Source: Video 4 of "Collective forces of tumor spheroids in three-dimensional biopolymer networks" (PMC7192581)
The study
The authors develop a method to estimate the forces that multicellular tumor spheroids and patient tumor samples exert on a surrounding 3D collagen gel. They track marker beads in the gel by particle image velocimetry and compare the displacements with simulations of the nonlinear collagen material.

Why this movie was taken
It is an example recording used to test the method on one cell type. The spheroid was grown from 4000 primary triple-negative breast cancer cells (patient-derived mesenchymal tumor cells, no drug treatment) and embedded in 1.2 mg/ml collagen containing 4 µm silica beads as fiducial markers. Imaging started after about 1 h of gel polymerization. Single-panel brightfield view of the spheroid's equatorial plane, 4x objective (NA 0.13), no fluorescent markers; the large dark object is the spheroid and the small dark specks in the gel are the beads. One image every 10 min for about 24 h, at 37 °C and 5% CO2; clock at upper left (HH:MM:SS). Scale bar 200 µm.

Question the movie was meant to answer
Do the spheroid and the beads in the surrounding collagen change position or shape over 24 h, and if so in what direction, how far from the spheroid, and when?

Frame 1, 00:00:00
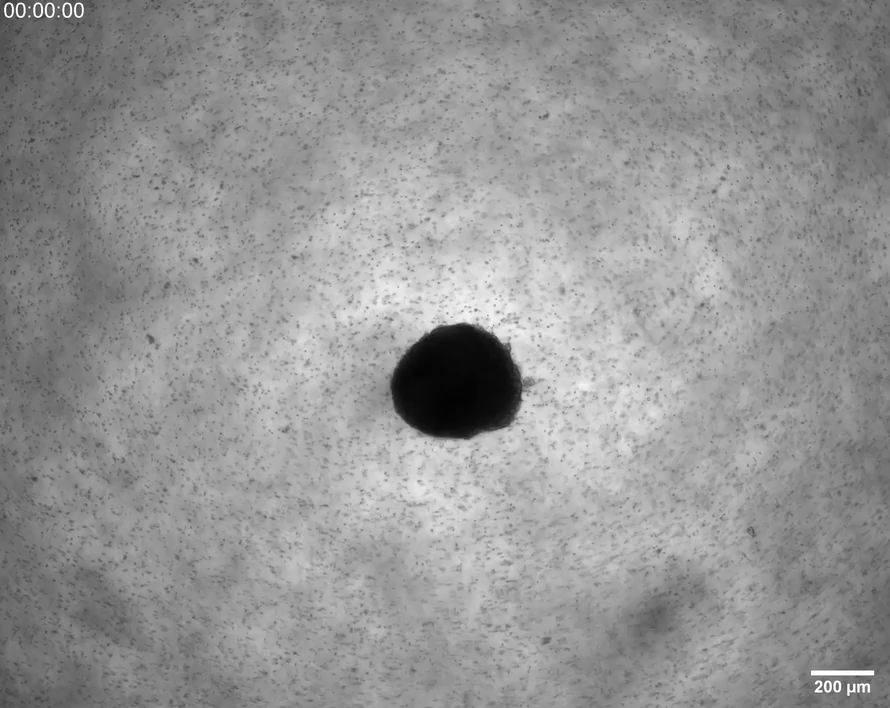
About 4000 patient-derived, mesenchymal triple-negative breast cancer cells have packed into one spheroid, roughly 400 by 360 µm and thick enough to block the transmitted light. Around it lies a soft network of collagen I fibres, too fine to resolve here, with silica beads trapped in it that report how the gel moves. In other work, mesenchymal cells like these bind collagen through integrins and pull on it with actomyosin. When the outer cells do this together, the whole spheroid acts as a contractile body that draws gel inward. Collagen stiffens when stretched and buckles when compressed, so such pulls should carry far along tensed fibres. The experiment asks how far and how fast the beads are displaced, from which the authors infer collective force; the same cells may also invade along the fibres.

At this starting point, about an hour into polymerization, the spheroid is compact and its border mostly smooth, with no invading strands. Slight roughness and a small tuft on one flank are probably loosely attached cells or debris. Beads lie scattered right up to the surface without obvious crowding or radial alignment, but one frame cannot exclude tension already present; it serves as the reference for later displacement.

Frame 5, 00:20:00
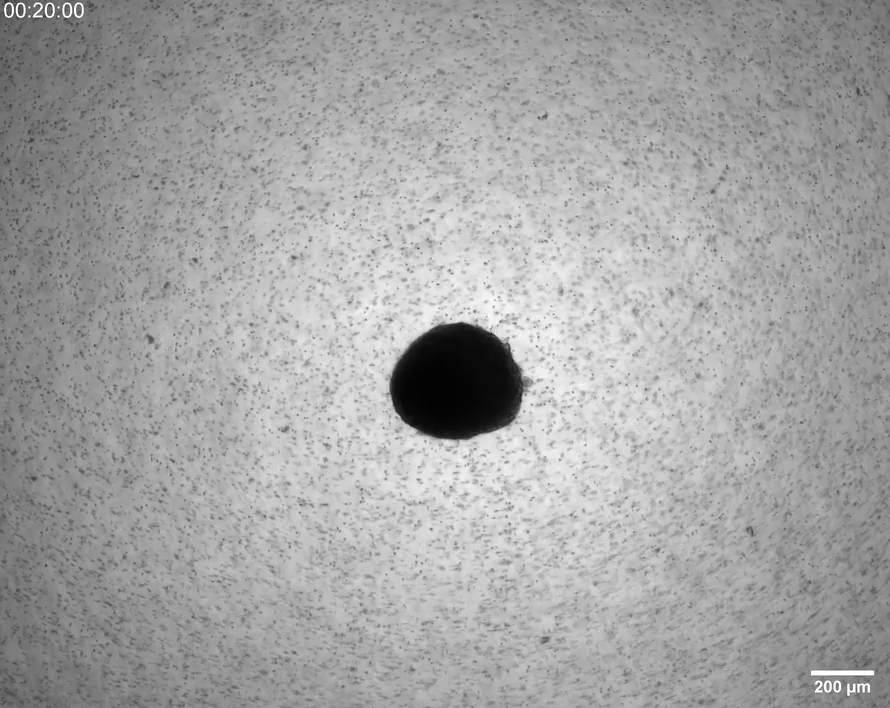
The spheroid is probably already starting to draw in the gel around it within the first 20 minutes. Averaged over many beads and after allowing for a small sideways drift, the collagen within about 450 µm of the centre has moved inward by roughly 3–4 µm, and by only 1–2 µm near 1 mm. A displacement that points to the spheroid from all sides and fades with distance fits a pull from its surface better than stage drift. It is still too small to see in any single bead with confidence. The outline keeps its size and shape, and no strands leave the surface, so the first traction comes before any visible invasion.

The small tuft on the flank shortens slightly, by several micrometres, and sits tighter against the border. Its cells may be rounding up or joining the spheroid, or surface cells may be hauling in the collagen they hold. Outer cells have probably already formed some integrin adhesions and loaded their actomyosin during the hour of polymerization.

The blurred shadows over the gel cleared because of the optics, probably condensation evaporating, so this is not collagen remodelling.

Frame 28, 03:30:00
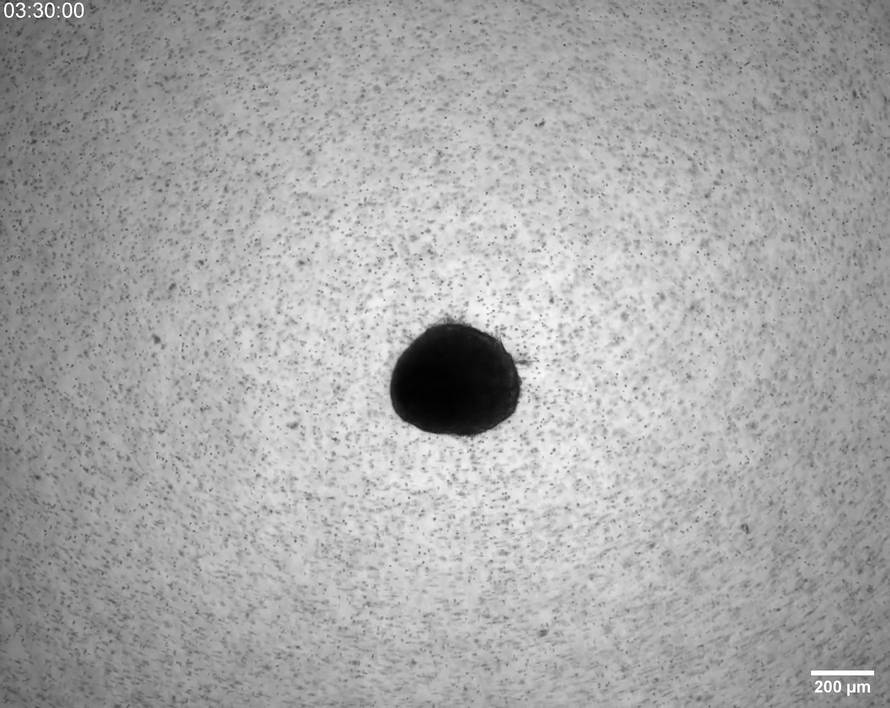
The spheroid is now pulling on its surroundings collectively. Beads on opposite sides all shift toward it, which rules out stage drift. Those about 650 µm from its centre have moved roughly 30 µm, and those near 1 mm about 20 µm. The pull is fastest at the start: gel at 500–700 µm moves about 15 µm within the first hour, then slows to roughly 5–6 µm/h by 02:00–03:30. The outer cells were therefore probably contractile from early on and first took up a soft, slack gel; the slowing fits collagen that resists more as it stretches, though further setting of the gel could add to it. The long reach fits tension carried by strain-stiffened collagen.

The spheroid itself shrinks by only about 5–10 µm across, less than the far gel has moved. Surface cells are therefore probably hauling collagen in and compacting it at the border, rather than the whole cell mass merely shrinking.

The earlier tuft flattens into the border by about 2 h. From about 02:20 a thin spike grows from the flank nearby, followed by short, fuzzy projections on the upper border. These are probably mesenchymal cells extending protrusions along the fibres, the first hint of invasion, though gathered collagen and beads could add to the texture. Traction came first: most of this interval's gel motion happened before any spike. In fibrosarcoma spheroids, too, contraction precedes invasion (PMC4791242).

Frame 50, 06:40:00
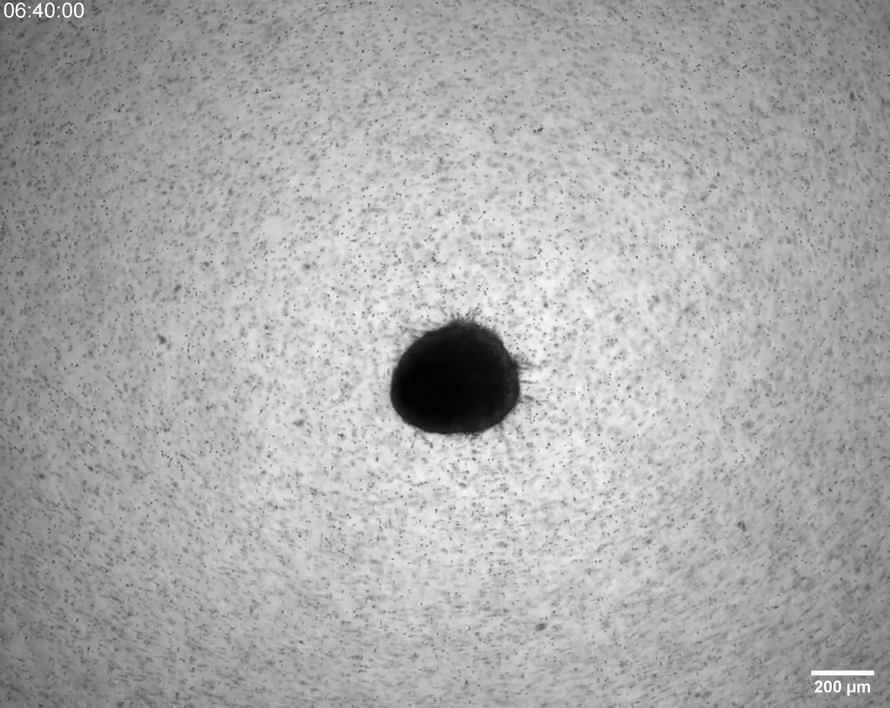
The spheroid keeps pulling while its surface cells begin to invade, and one may already have left. Specks on all sides creep steadily inward, by a further 20–25 µm at 500–600 µm from the centre and about 15 µm near 1 mm. At 5–7 µm/h this is slower than the opening hour but no longer falling, so contractility is being sustained rather than relaxing. The spheroid's core stays almost the same size, which strengthens the view that outer cells haul collagen toward a stationary mass.

The short projections lengthen and multiply into thin radial spikes. The upper border sprouts first, a second group appears on the flank around 05:00, and short ones follow on the underside from about 05:40; the opposite flank stays mostly smooth. Many reach 40–60 µm, long enough to be elongated mesenchymal cells or their leading protrusions. Beyond the apex a small, radially stretched object moves outward from about 05:40 and lies some 140 µm off the border by 06:40. It travels against the inward-moving gel, so it is probably a crawling cell, the first to detach, although nothing labels it as a tumour cell. Radial tension probably aligns fibres into tracks that guide such cells, but fibres are not resolved here.

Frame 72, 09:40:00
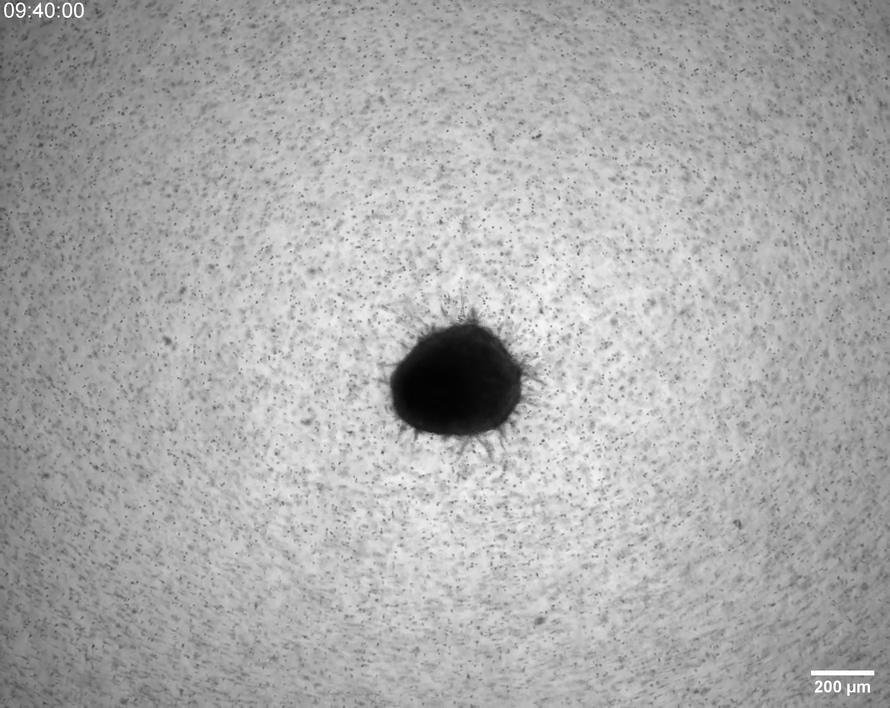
The surface cells now invade on nearly every side while the spheroid keeps its grip on the gel. The left flank, smooth until now, puts out short spikes of about 30–40 µm from around 07:50. The underside adds several thicker, splayed strands by about 08:40, and the longest ones there and on the upper border reach roughly 80–100 µm. At that length they are probably elongated cells leaving the surface, perhaps in file.

Single cells also move ahead of these strands. The one beyond the apex crawls on to about 300 µm from the border, at roughly 60 µm/h, and another advances from the upper left at a similar or slower pace. Both move radially outward through gel that is moving the other way, so they must be gripping and climbing the collagen rather than being carried.

Invasion does not release the tension: specks all around move inward by another 20–25 µm at 500–600 µm from the centre and 15–20 µm at 0.8–1 mm, with no sign of slowing. The core barely changes size, so surface and invading cells probably supply most of the pull by hauling collagen past their adhesions. The border grows more angular where strands are rooted, as expected if cells stream out or pull there. I cannot separate the invaders' share of the force from that of cells still in the border.

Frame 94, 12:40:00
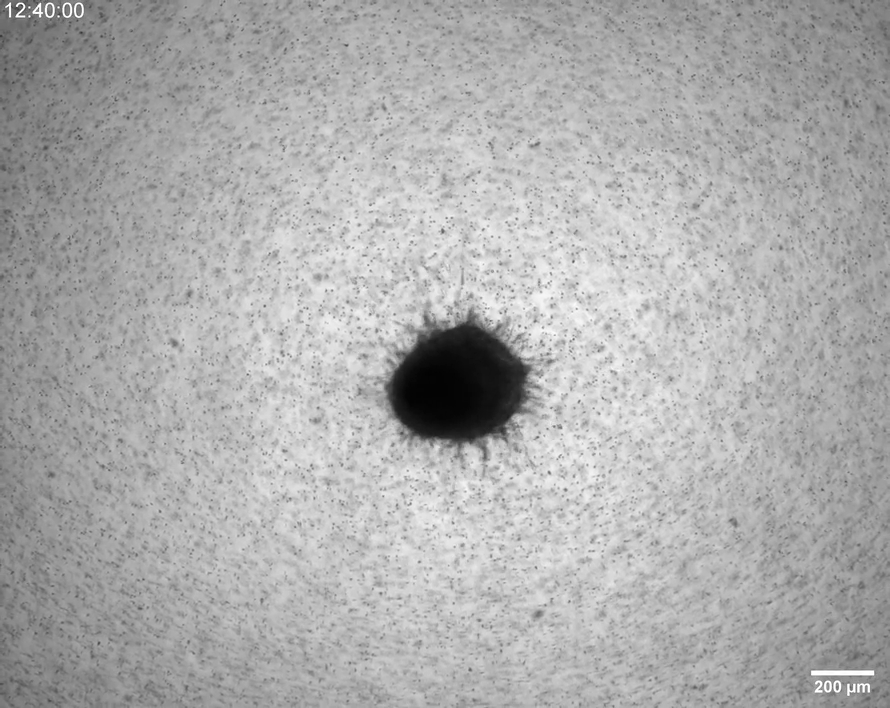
The spheroid now sheds single cells on several sides while drawing the gel in faster. One leaves the underside and crawls from near the border to about 520 µm from the centre by 12:20, covering roughly 100 µm each hour. Others advance from the left flank and upper left at about 50–60 µm/h, and one starts from the lower left near 10:50. A slender, radially oriented cell, or a long leading process, also becomes distinct beyond the apex from about 11:00–11:40. By 12:40 its tip lies about 170 µm out, having advanced roughly 40 µm in an hour with a visible gap behind it, although a thin tail or a link outside the focal plane could still tether it. All of them travel against the inward-moving gel, so they must be crawling along the collagen. They stay close to radial paths, as expected if tension has drawn fibres into radial tracks.

Specks at 0.8–1 mm move inward by another 20–25 µm. The pace rises from about 6 to nearly 8 µm/h, so contractile force is still building while cells leave. Spikes become denser on the upper border and left flank, while the underside strands reshape without clear net lengthening. The dark body broadens by about 15–25 µm, probably as cells and compacted collagen thicken its rim. That argues further against shrinkage of the core as the source of the pull.

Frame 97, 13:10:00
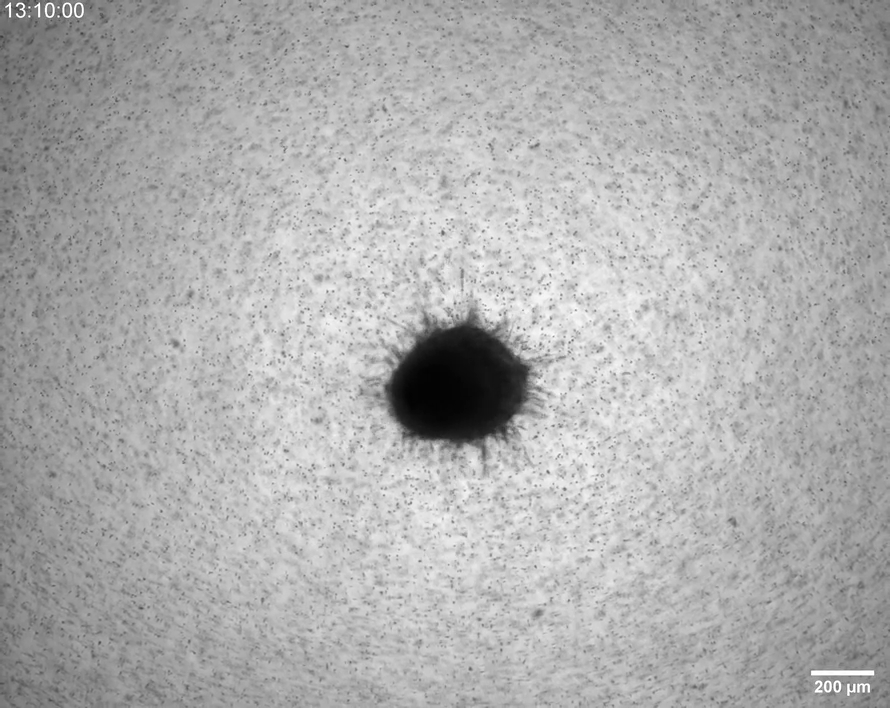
The slender cell beyond the apex pauses while neighbouring cells strengthen the invasion front. Its outer tip stays at roughly the same distance, and its visible body first shortens to about 30 µm around 13:00 and then reappears rearward, reaching about 70 µm. The spike at the spheroid's apex extends toward it, so the gap between them narrows by about half. Its separation is therefore uncertain: the "gap" may be a thin tail moving into focus, or a second cell may be following the same collagen track. Holding its tip steady while gel is drawn inward still requires some outward crawling or extension.

Thin spikes on the upper-left shoulder and right flank become longer and more distinct, some reaching about 80–100 µm, whereas the longest underside strands barely change. The right-flank spike gains about 30 µm in the half hour. The separated cells on the left and lower left continue outward. Far specks shift inward by about 4 µm, which keeps the recent pace of roughly 8 µm/h. The core stays nearly constant, so contraction has neither surged nor relaxed.

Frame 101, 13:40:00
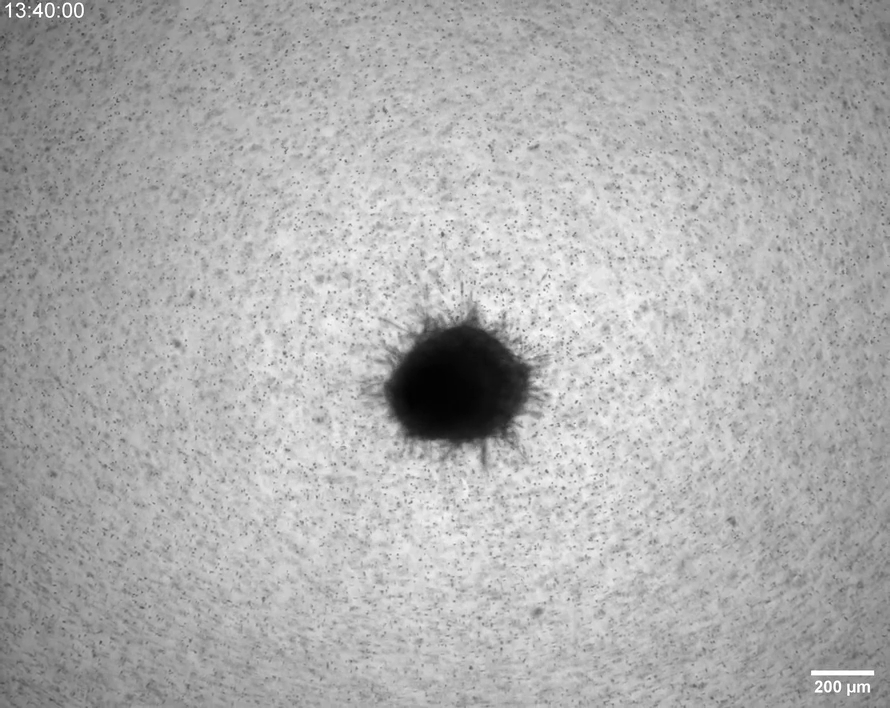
The invaders now diverge: the slender cell beyond the apex draws back while one on the right flank breaks away. Between 13:20 and 13:40 the outer part of the apex cell fades and its tip ends about 30–40 µm nearer the spheroid, and its rear end hardly moves. That is far more than the few micrometres of gel motion, so inward drift of the collagen cannot explain it. The cell is probably retracting a leading protrusion that lost its grip, although the tip may instead have tilted out of focus.

On the right flank the long spike loses its outer part because that part moves off. A short radial streak runs ahead of the fringe and by 13:40 lies roughly 180–200 µm beyond the body, having advanced some 70–80 µm in half an hour. It is probably a cell letting go of the strand behind it and sprinting along a collagen track. A thin spike on the upper-left shoulder gains about 20–30 µm. Individual cells are therefore extending, withdrawing and escaping independently.

Far specks still edge inward by about 4 µm, and the core is unchanged. The shared pull does not visibly depend on any one invader.

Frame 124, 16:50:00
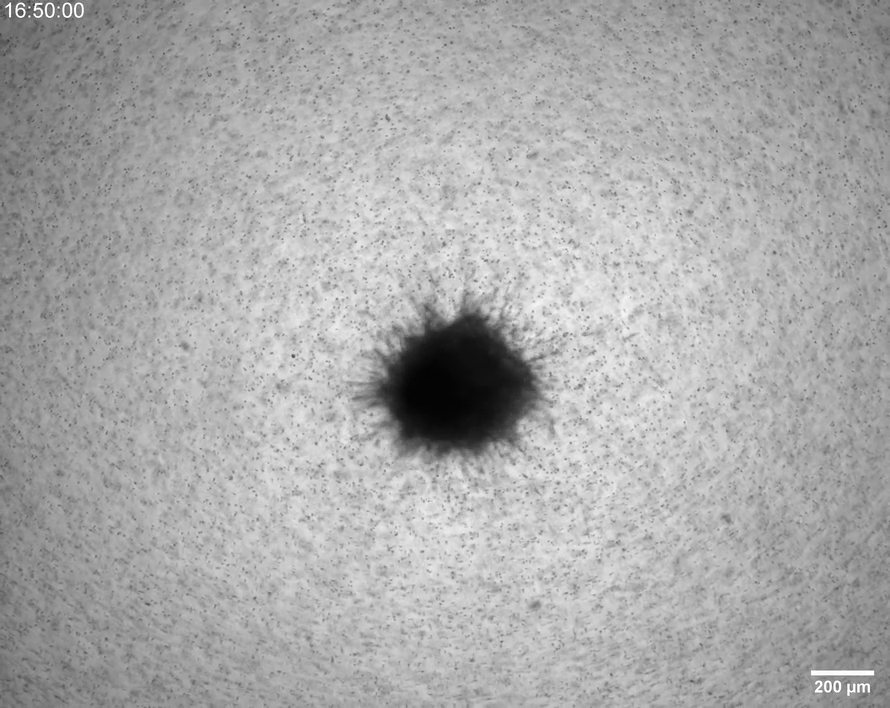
The spheroid's invasion shifts from scattered spikes to a dense, almost continuous fringe, with single cells travelling far ahead of it, while its pull on the gel is strong. Spikes crowd together on the upper border and both flanks, many with tips about 80–100 µm out. The long single strand on the underside shortens from about 14:10 and is lost by 14:50, replaced by a broad fuzzy rim and a lobe at the lower-left corner, so more surface cells are joining in. The apex cell stays beside a parallel spike until about 15:00 and then merges with the fringe.

The cell that left the right flank halts about 460 µm from the centre for an hour, then crawls on to roughly 590 µm. A second follows from the upper-right fringe, crossing the fringe edge around 16:20 and reaching about 450 µm by 16:50. Others move out on the left and lower left. Their stop-and-go advance, mostly at 50–100 µm/h, suits cells repeatedly gripping and releasing fibres.

The dark body grows about 40–55 µm taller and 30–45 µm wider, probably through cells moving outward and collagen packing at the rim, although out-of-focus cells may exaggerate it. Specks at 0.75–0.95 mm move inward on all sides by about 25 µm, roughly 8 µm/h, the fastest sustained pace so far outside the first hour. Contraction and invasion therefore continue together.

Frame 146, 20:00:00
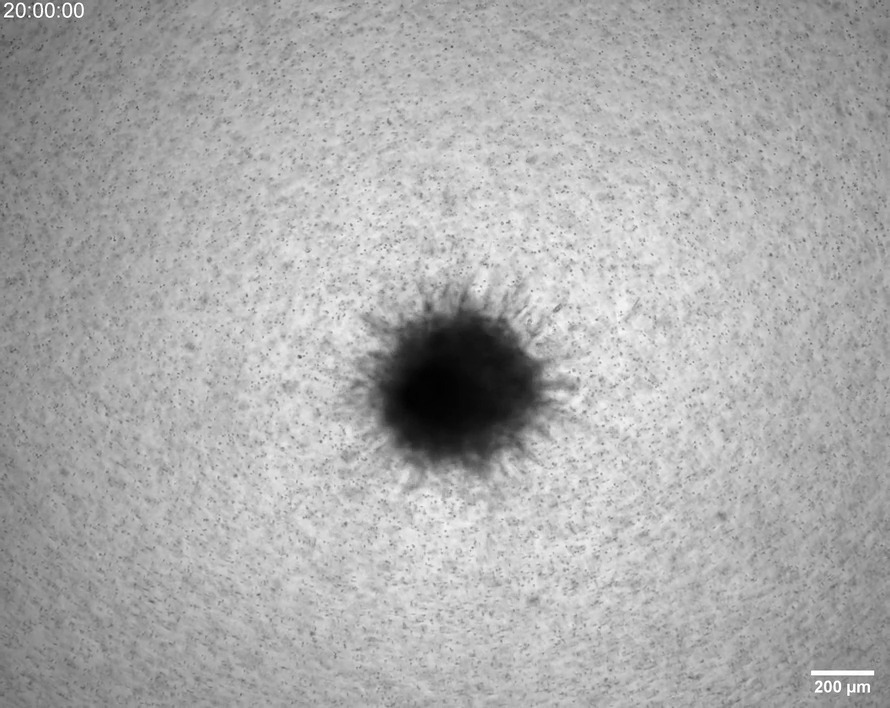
The spheroid's invasion front moves outward on all sides while the gel is drawn in more slowly. Between about 17:30 and 19:00 the angular apex and lower-left lobe merge into a rounder body, which ends roughly 45–50 µm taller and 15–30 µm wider. Cells are probably filling in between the earlier spikes, although out-of-focus cells add to the shadow.

The fringe coarsens from fine spikes into thicker, separate strands, with tips on the upper border about 100–130 µm out, a stout strand on the right flank by 19:20 and splayed ones beneath. Whole cell bodies are probably now following the first protrusions. Ahead of them, the second cell from the upper-right fringe crawls from about 450 to 630 µm from the centre by 19:20, some 380 µm beyond the body, and then stalls. The first goes further still, to about 750 µm, while a third turns back after 19:10. These are true escapees, since their paths can be followed out of the fringe through gel moving the other way, but not all of them persist.

Specks 500–950 µm away creep inward by another 15–20 µm, about 5 µm/h, well below the 8 µm/h of the previous hours and slowing near and far alike. Since the gel still moves inward, traction is maintained; it may be approaching a balance with stiffened collagen.

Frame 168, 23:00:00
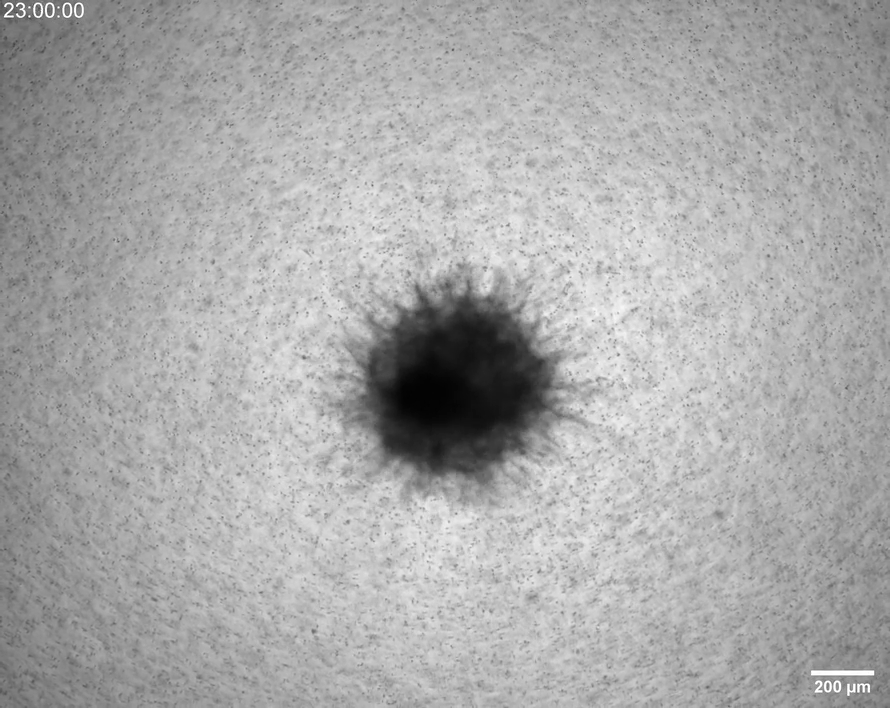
The spheroid is loosening from a compact ball into a spreading, less dense cell mass, and the gel still moves inward but ever more slowly. The dark body widens steadily by about 60–80 µm in each direction, while its outer and upper zone lets more light through and the densest core remains toward the lower left. This suggests that cells are leaving the thick mass and moving into the surrounding collagen, rather than only packing onto a rim as I proposed earlier. Proliferation or shifted focus could contribute.

The fringe advances with the border: upper tips end roughly 50–60 µm farther out. On the lower right flank, a thin strand becomes distinct by about 20:20 and persists, reaching perhaps 150 µm beyond the body, probably elongated cells following one another along a collagen track. More single cells crawl outward beyond the fringe, notably two on the upper right that end some 250 µm or more from the body.

Recognisable specks 800–950 µm from the centre creep inward by only about 10–12 µm, or 3–4 µm/h. Because the displacement still grows, the gel has not been released and the pull has not visibly weakened. A steady force meeting stiffened collagen, slipping fibres or a looser cell mass could each slow the motion.

